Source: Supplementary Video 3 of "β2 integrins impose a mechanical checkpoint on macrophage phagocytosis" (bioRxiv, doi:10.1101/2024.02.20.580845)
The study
The authors make hydrogel (DAAM) microparticles of similar size, 9-11 µm across, but different stiffness, coat them with ligands that macrophages recognise, and test how particle stiffness affects phagocytosis.

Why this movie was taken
It is an additional live example of a macrophage with a soft (0.6 kPa) particle coated with IgG. The cell is a mouse macrophage derived from HoxB8-ER immortalised progenitors, with no gene knockout described. It expresses f-Tractin-mCherry, which marks F-actin (magenta). The particle is fluorescently labelled (green). Imaging was by spinning disk confocal, 63× objective, as z-stacks with 0.3 µm steps, about 10-15 s per stack; recording started once a cell and particle were found in contact. The file opens with a text card. A later section, labelled "Oblique Slice", shows only the F-actin signal in a slice along the axis of the phagocytic cup. The layout of the other sections is unsure. The last frame's clock reads 0:21:01 (h:min:s). Scale bar 12 µm in that section.

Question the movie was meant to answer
How do the macrophage's F-actin and the soft particle's shape and coverage change over time?

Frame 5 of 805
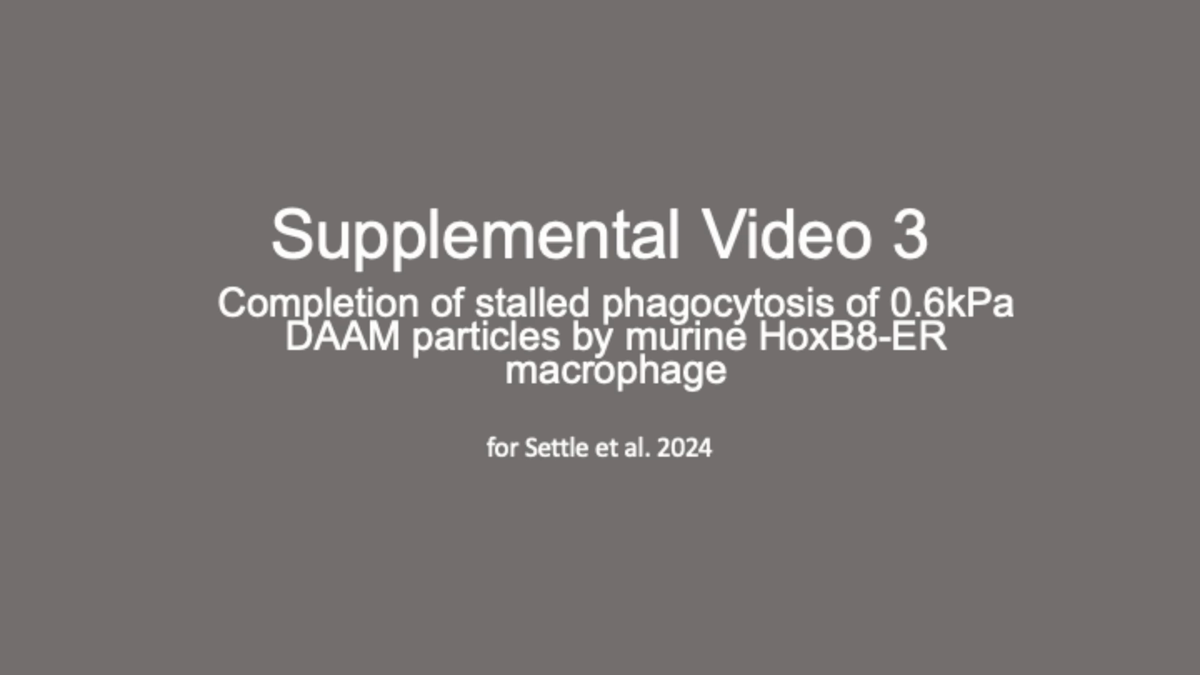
A macrophage eats an IgG-coated target by binding the antibody's Fc region with its Fcγ receptors. In well-studied cases, Src-family and Syk kinases relay that binding to PI3K and Rho-family GTPases, which drive Arp2/3-dependent actin branching. The growing F-actin pushes membrane up around the target as a phagocytic cup, fresh receptor contacts guide the rim forward, and actin usually clears from the base before the rim closes and seals a phagosome. Myosin and adhesion molecules such as integrins can let the cup grip and squeeze its target.

Here the target is a 9-11 µm hydrogel sphere of only 0.6 kPa, soft enough to deform under those forces. A soft target may give the cell's force-sensing machinery little resistance, so the cup could slow or stop even though the ligand is present. f-Tractin-mCherry will report where F-actin gathers, and the labelled particle will report indentation, squeezing and coverage.

No cell or particle is visible yet, so the state of the cup cannot be judged. The opening card says that a stalled phagocytosis is completed; that is the authors' reading, to be tested against the F-actin and particle shape. Recording began after contact, so the earliest receptor engagement may be missing.

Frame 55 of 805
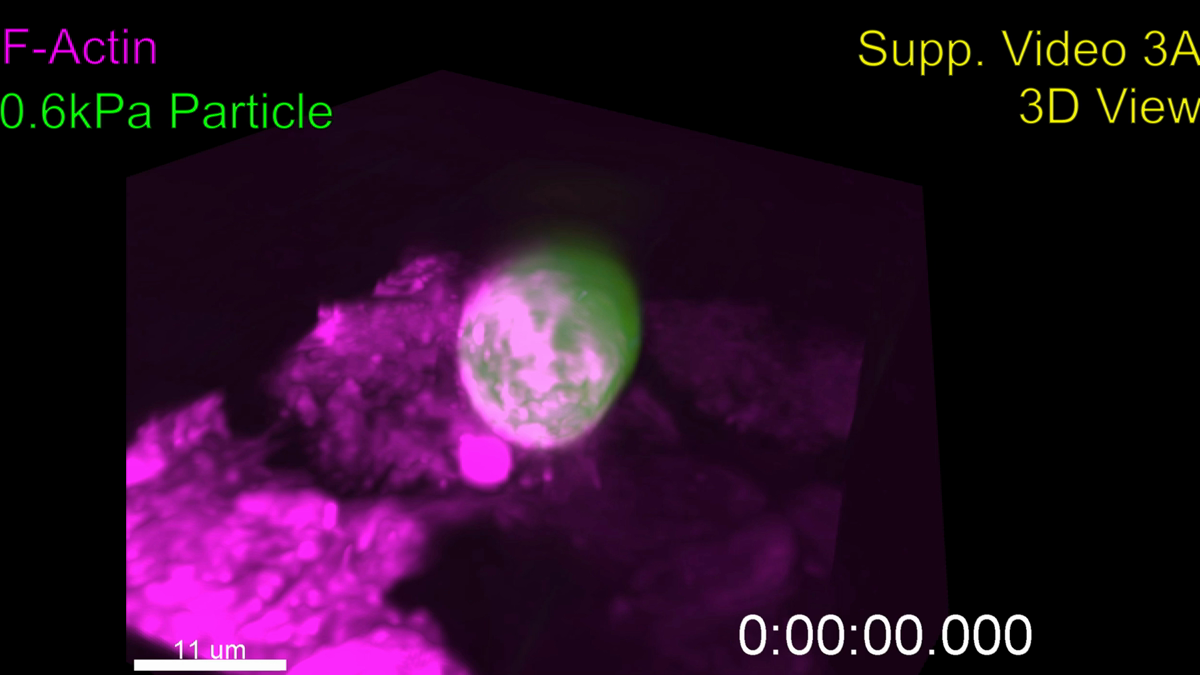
The macrophage has already built a phagocytic cup when the clock starts: F-actin coats much of the near side of the soft particle, while a cap on the far upper side, roughly 3 µm deep in this view, has particle signal but little or no F-actin. Fcγ receptor signalling has therefore probably been driving actin assembly for some time. Whether the cup has stalled cannot be told from one time point.

The cup's F-actin is a patchwork of dense clumps and strands around dimmer gaps where the particle shows through. Such clumps could be actin 'teeth', Arp2/3-built protrusions that indent and squeeze soft IgG-coated targets in other macrophages (PMC8585483), though this is a guess, and uneven actin clearance would also leave gaps. The particle has no waist, but it is not round either: it is egg-shaped, about 1.2 times longer than wide, with a flattened flank low on its far side. Axial blur can stretch a sphere but should not flatten one flank, so the cup is probably deforming the gel.

The spread cell beside the particle probably owns the cup. The compact, very bright body at the cup's base is unidentified. Neighbouring cells differ widely in f-Tractin brightness, probably reflecting reporter expression.

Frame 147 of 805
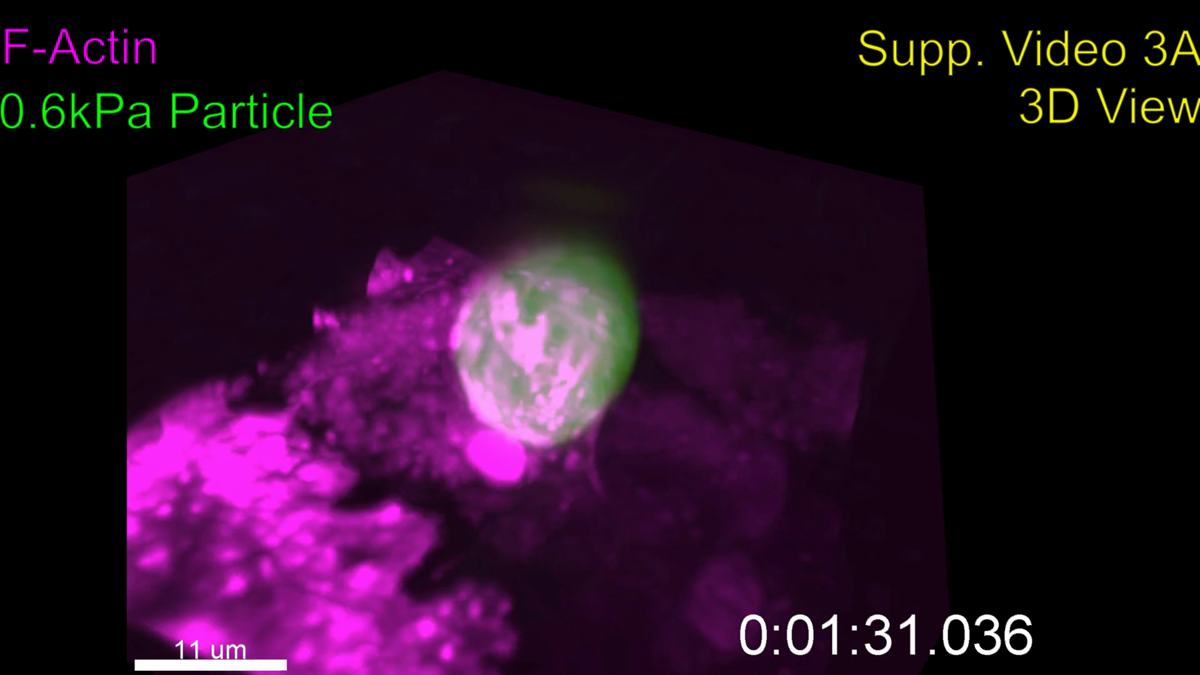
The cup keeps remodelling its F-actin over these 91 seconds while gaining at most a little ground on the particle. Dense clumps on the covered side have merged, split and shifted, briefly forming an elongated band at about 31 s. The bare far cap becomes shallower, from about 3 to 2 µm in this view, though tilting of the particle could account for part of that. Polymerisation and disassembly are therefore probably both active, and Fcγ receptor signalling has probably not shut off. The rim may be creeping because little of the actin assembly is turned into forward movement, perhaps because the soft gel offers little resistance. That fits a slow or stalling cup better than a brisk advance.

The particle stays egg-shaped without a waist. Its far flank remains flattened, though less than at the start, so the cup probably keeps a mild deformation on the gel.

The probable host cell also ruffles: an actin-rich fold touches the particle's edge at 31 s, then gives way to a thin sheet without visibly extending the cup. The brighter neighbour reshapes its edge too, so part of this activity is general macrophage motility. The bright body stays at the base, still unidentified.

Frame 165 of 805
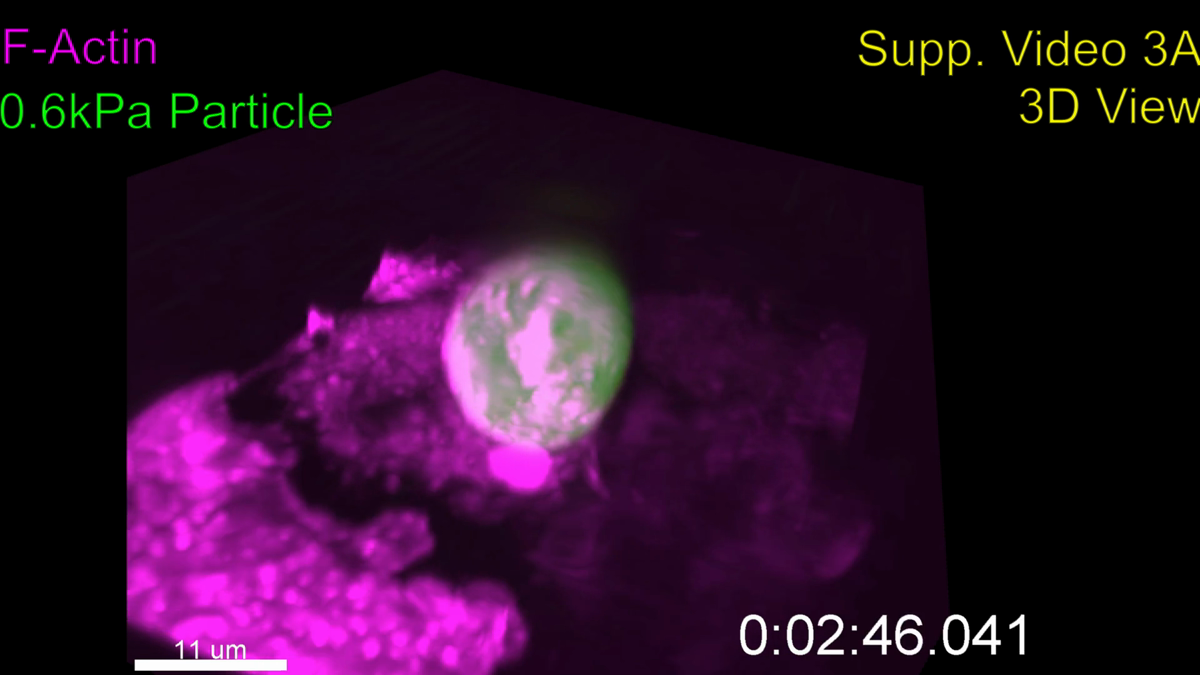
The cup keeps turning over its F-actin for another 75 seconds while coverage creeps on slowly. The upper clumps break up while a dense vertical clump consolidates in the middle of the covered face, so actin is still being assembled and dismantled under probably continuing Fcγ receptor signalling. Faint F-actin spreads toward the top and far side, and the bare cap thins to a crescent about 1-1.5 µm deep. A slight turning of the particle could contribute, but a slow advance is now likelier than a complete standstill. The particle has no waist, yet its far flank stays flattened, so the cup probably still deforms it mildly.

The bright basal body slides roughly 2 µm along the particle's underside and looks flatter. It is therefore mobile, perhaps a protrusion or a small actin-rich cell fragment.

Beside the cup, the probable host's ruffle condenses, then widens into a speckled sheet. The brighter neighbour draws back, opening a gap spanned by a thinning actin strand, so motility continues even though engulfment progresses only slowly.

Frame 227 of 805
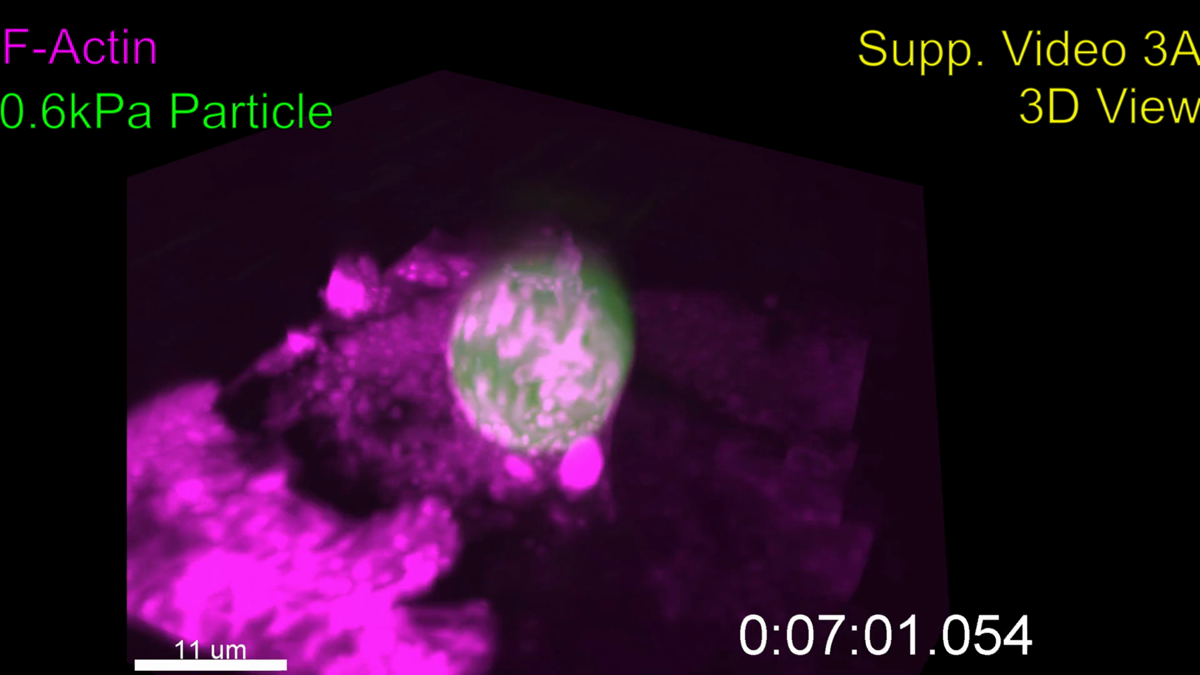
The cup's slow creep comes to a halt along most of the rim, and a local push then starts at the top. The bare far crescent thins slightly until about 4:16 and then hardly changes, while F-actin clumps keep rearranging on the covered face. Around 6:01-6:16 bright F-actin reaches the particle's upper edge. By 6:31 a sheet stands up off the surface there, and at 7:01 a ragged edge with a spike remains. Actin assembly is therefore strong at one place on the rim, but part of it goes into membrane that leaves the particle. Engulfment is slow, uneven and incomplete. The particle has no waist, although the flattening low on its far side persists, so the cup probably still deforms it.

The bright basal body slides about 4-5 µm along the underside, and by 5:01 a smaller piece lies separate behind it. That favours a mobile actin-rich protrusion or fragment over a fixed part of the cup.

The probable host's ruffle repeatedly spreads and folds, looking ring-like around 5:01-5:31, perhaps a macropinocytic cup, so the cell's protrusive machinery remains active away from the particle too.

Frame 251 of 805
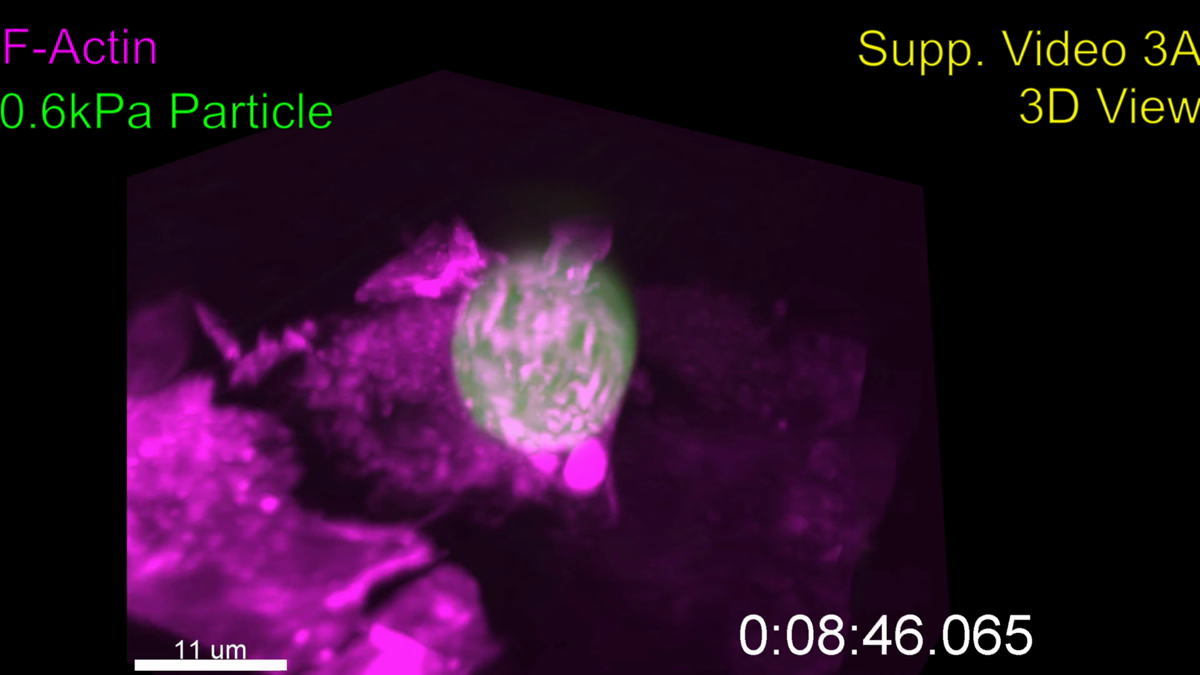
The cup's rim keeps pushing at the particle's top, but much of that effort leaves the target's surface. The F-actin that reached the top becomes a ruffle: it spreads into wing-like flaps by 7:46, shrinks around 8:31, and stands up again as a folded sheet at 8:46. Actin assembly there is clearly vigorous, but this membrane is probably not staying attached to the IgG surface closely enough to zip forward. The far-side crescent thins only slightly. Dense F-actin has therefore not crossed it, although a sheet too thin to show in this view could have.

On the covered face, the broad clumps give way to smaller patches, many of them elongated from base toward rim. This may reflect smaller or reoriented protrusive or adhesive sites. No waist accompanies it, and the particle's flattened far flank begins to round.

The probable host's ruffle gathers into a dense fold against the particle's edge, while another ruffle flares at its far margin around 8:31 and collapses within 15 seconds. The bright basal body stays nearly still.

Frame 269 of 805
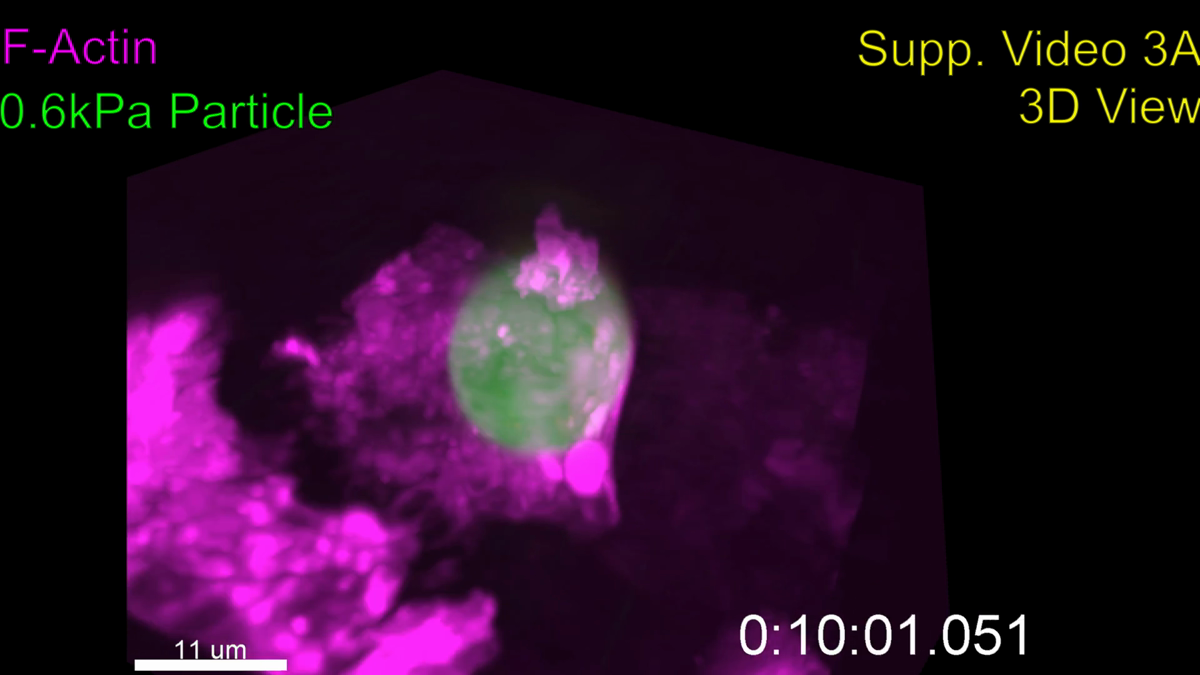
The cup abruptly ends its long turnover in place and strips F-actin from most of the particle's covered face within about a minute. Loss begins near 9:01 on the lower side nearest the probable host, then sweeps across the face. By 10:01 only small spots remain there. As the face clears, F-actin brightens along the far edge, where dense clumps already lay, and forms a band down to the bright basal body. At the particle's top the ruffle first expands into a broad sheet several micrometres tall at 9:01-9:16, then shrinks to a tuft.

Disassembly has therefore outrun assembly in a directional wave. In macrophages eating IgG-coated beads of similar size, PI3K-dependent inactivation of Rac and Cdc42 clears actin from the base while the pseudopods advance, and is needed to finish (PMC4634337). The brightening far edge fits such a forward shift and perhaps the end of the stall. Retraction of the cup remains possible, because f-Tractin does not show whether membrane still covers the cleared face; closure is not shown.

No waist forms as the actin clears. The host's ruffle beside the particle breaks up, then spreads into a thinner sheet.

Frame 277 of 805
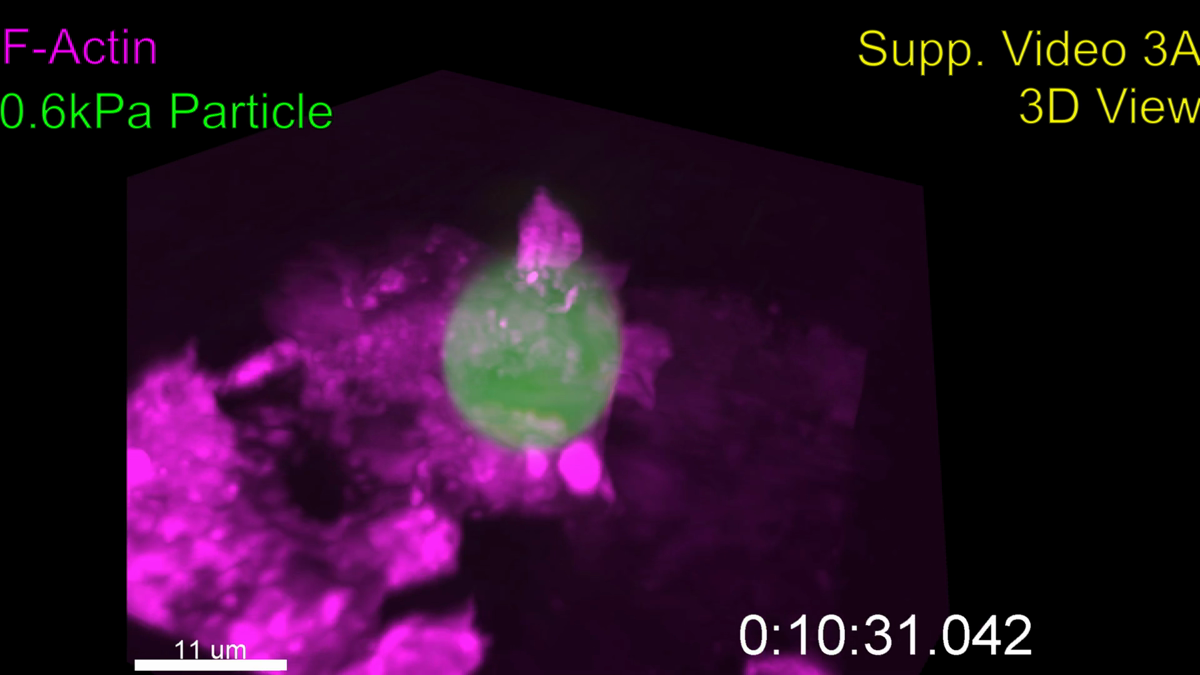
The cup's F-actin clearance now reaches the far side. The band that ran down that side to the basal body thins by 10:16 and is nearly gone by 10:31, leaving faint mottling on the upper face, a few small bright spots near the top and a patch on the underside. If that band was the shifted front of assembly, it lasted under a minute.

What assembly remains is mainly in membrane projecting off the particle: the tuft narrows, then rises as a pointed sheet at the top, and a thin flap emerges beyond the far edge. This could be leftover ruffling as the cup closes, with actin dismantled on a nearly sealed phagosome, or a cup letting go. Without a membrane marker, neither is settled.

As the dense F-actin disappears, the particle's far flank, flattened since the start, becomes evenly curved and the outline a smooth oval. The cup's actin was therefore probably holding the soft gel out of shape, and its loss lets the gel spring back.

The probable host also spreads a faint new sheet away from the particle, while its edge fold lengthens toward the brighter neighbour and nearly bridges the gap.

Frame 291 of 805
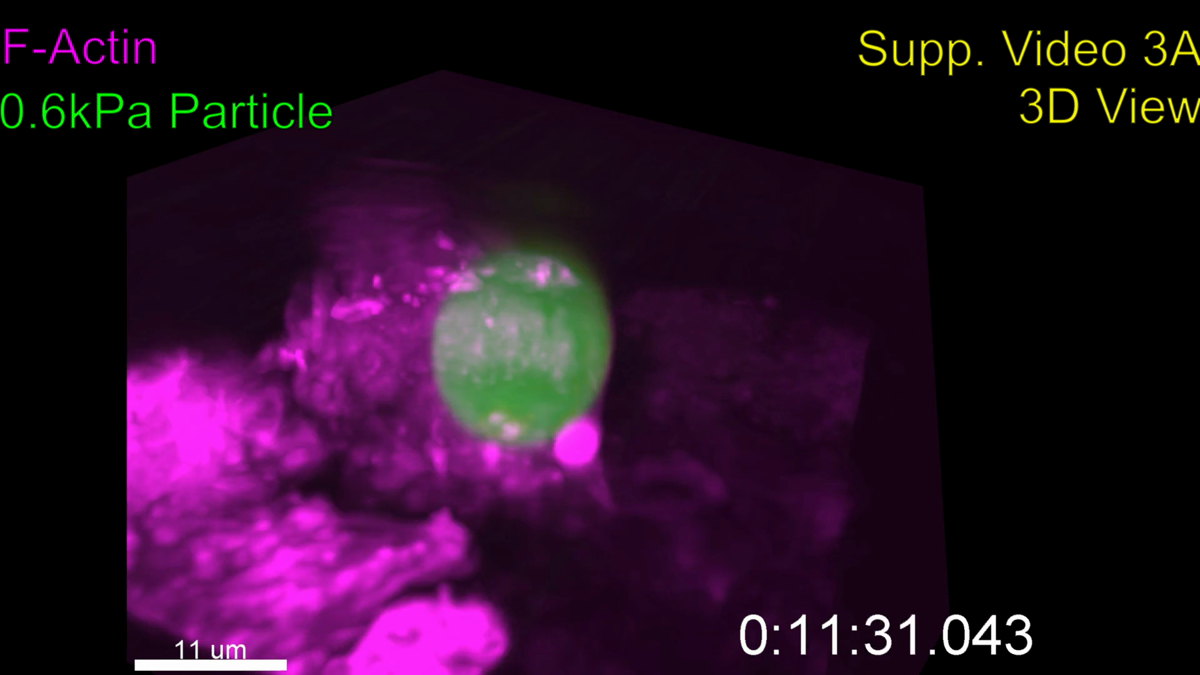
The macrophage now withdraws its large protrusions from the particle, as expected if the cup is finishing, though it does not prove that it has sealed. The flap beyond the far edge is gone by 11:01. The pointed sheet at the top narrows to a spike by 10:46, shortens, condenses into a compact knob by 11:16 and is lost by 11:31, leaving a few actin-rich spots. Assembly there has probably shut down while disassembly, perhaps with myosin contraction, pulls the membrane in.

Faint mottled F-actin persists across the particle's middle. The particle stays docked beside its probable host and keeps its smooth, evenly curved outline, so little actin-driven deformation remains. This modestly favours a covered, nearly closed phagosome over a cup letting go, but f-Tractin cannot show membrane fusion.

Protrusion elsewhere remains strong: the brighter neighbour spreads into much of the gap by 11:31, and the probable host forms small actin-rich folds along its upper margin. The shutdown is therefore local to the cup. The bright basal body rounds up and stays attached.

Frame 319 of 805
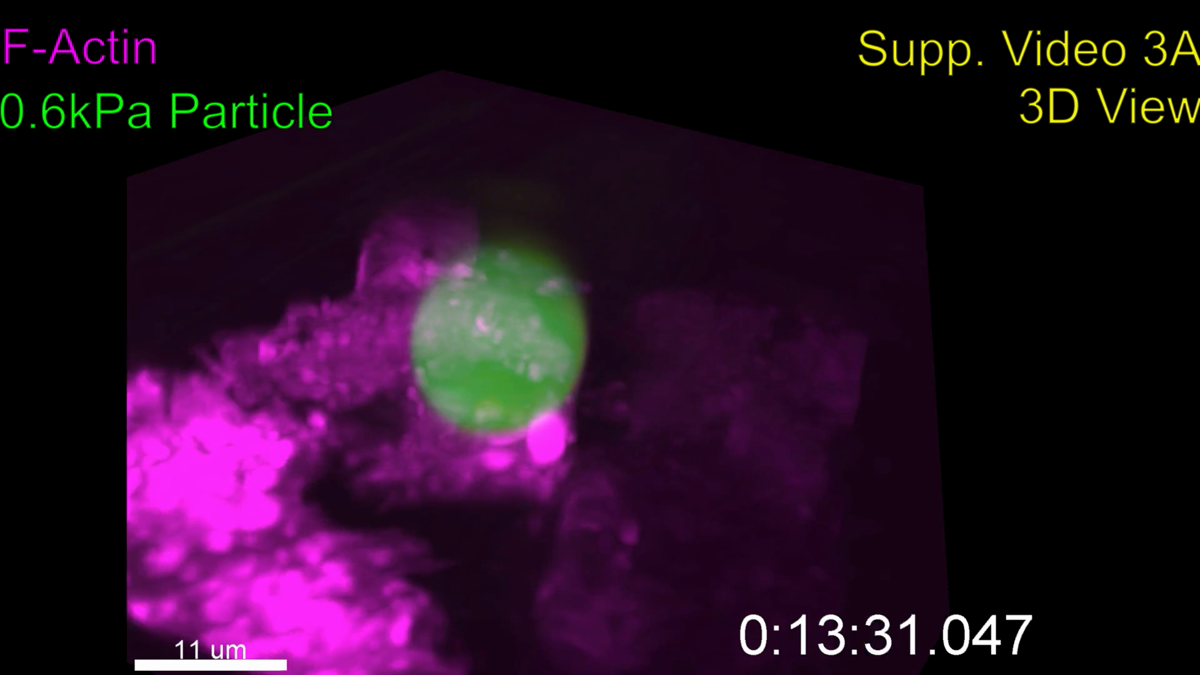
The macrophage now holds the particle with little actin on it, and the particle moves as though attached. Over two minutes the particle shifts about 2 µm toward its probable host, and the bright basal body shifts with it. Inward pulling by actomyosin after engulfment would explain this, but so would the host moving beneath an open cup.

Assembly at the target has become small and brief. An elongated F-actin patch forms near the top by 12:31, a bright streak lies at the far upper edge at 12:46, and only spots remain there at 13:01 before fading. This could be the last closing rim or leftover actin on a sealed phagosome; f-Tractin cannot separate them. Faint mottling persists across the middle while the lower face stays mostly bare, and the particle remains round.

The probable host narrows alongside the particle, then raises a new sheet beside its top by 13:31, so its protrusive machinery is still available. The brighter neighbour keeps remodelling, drawing back to reopen part of the gap.

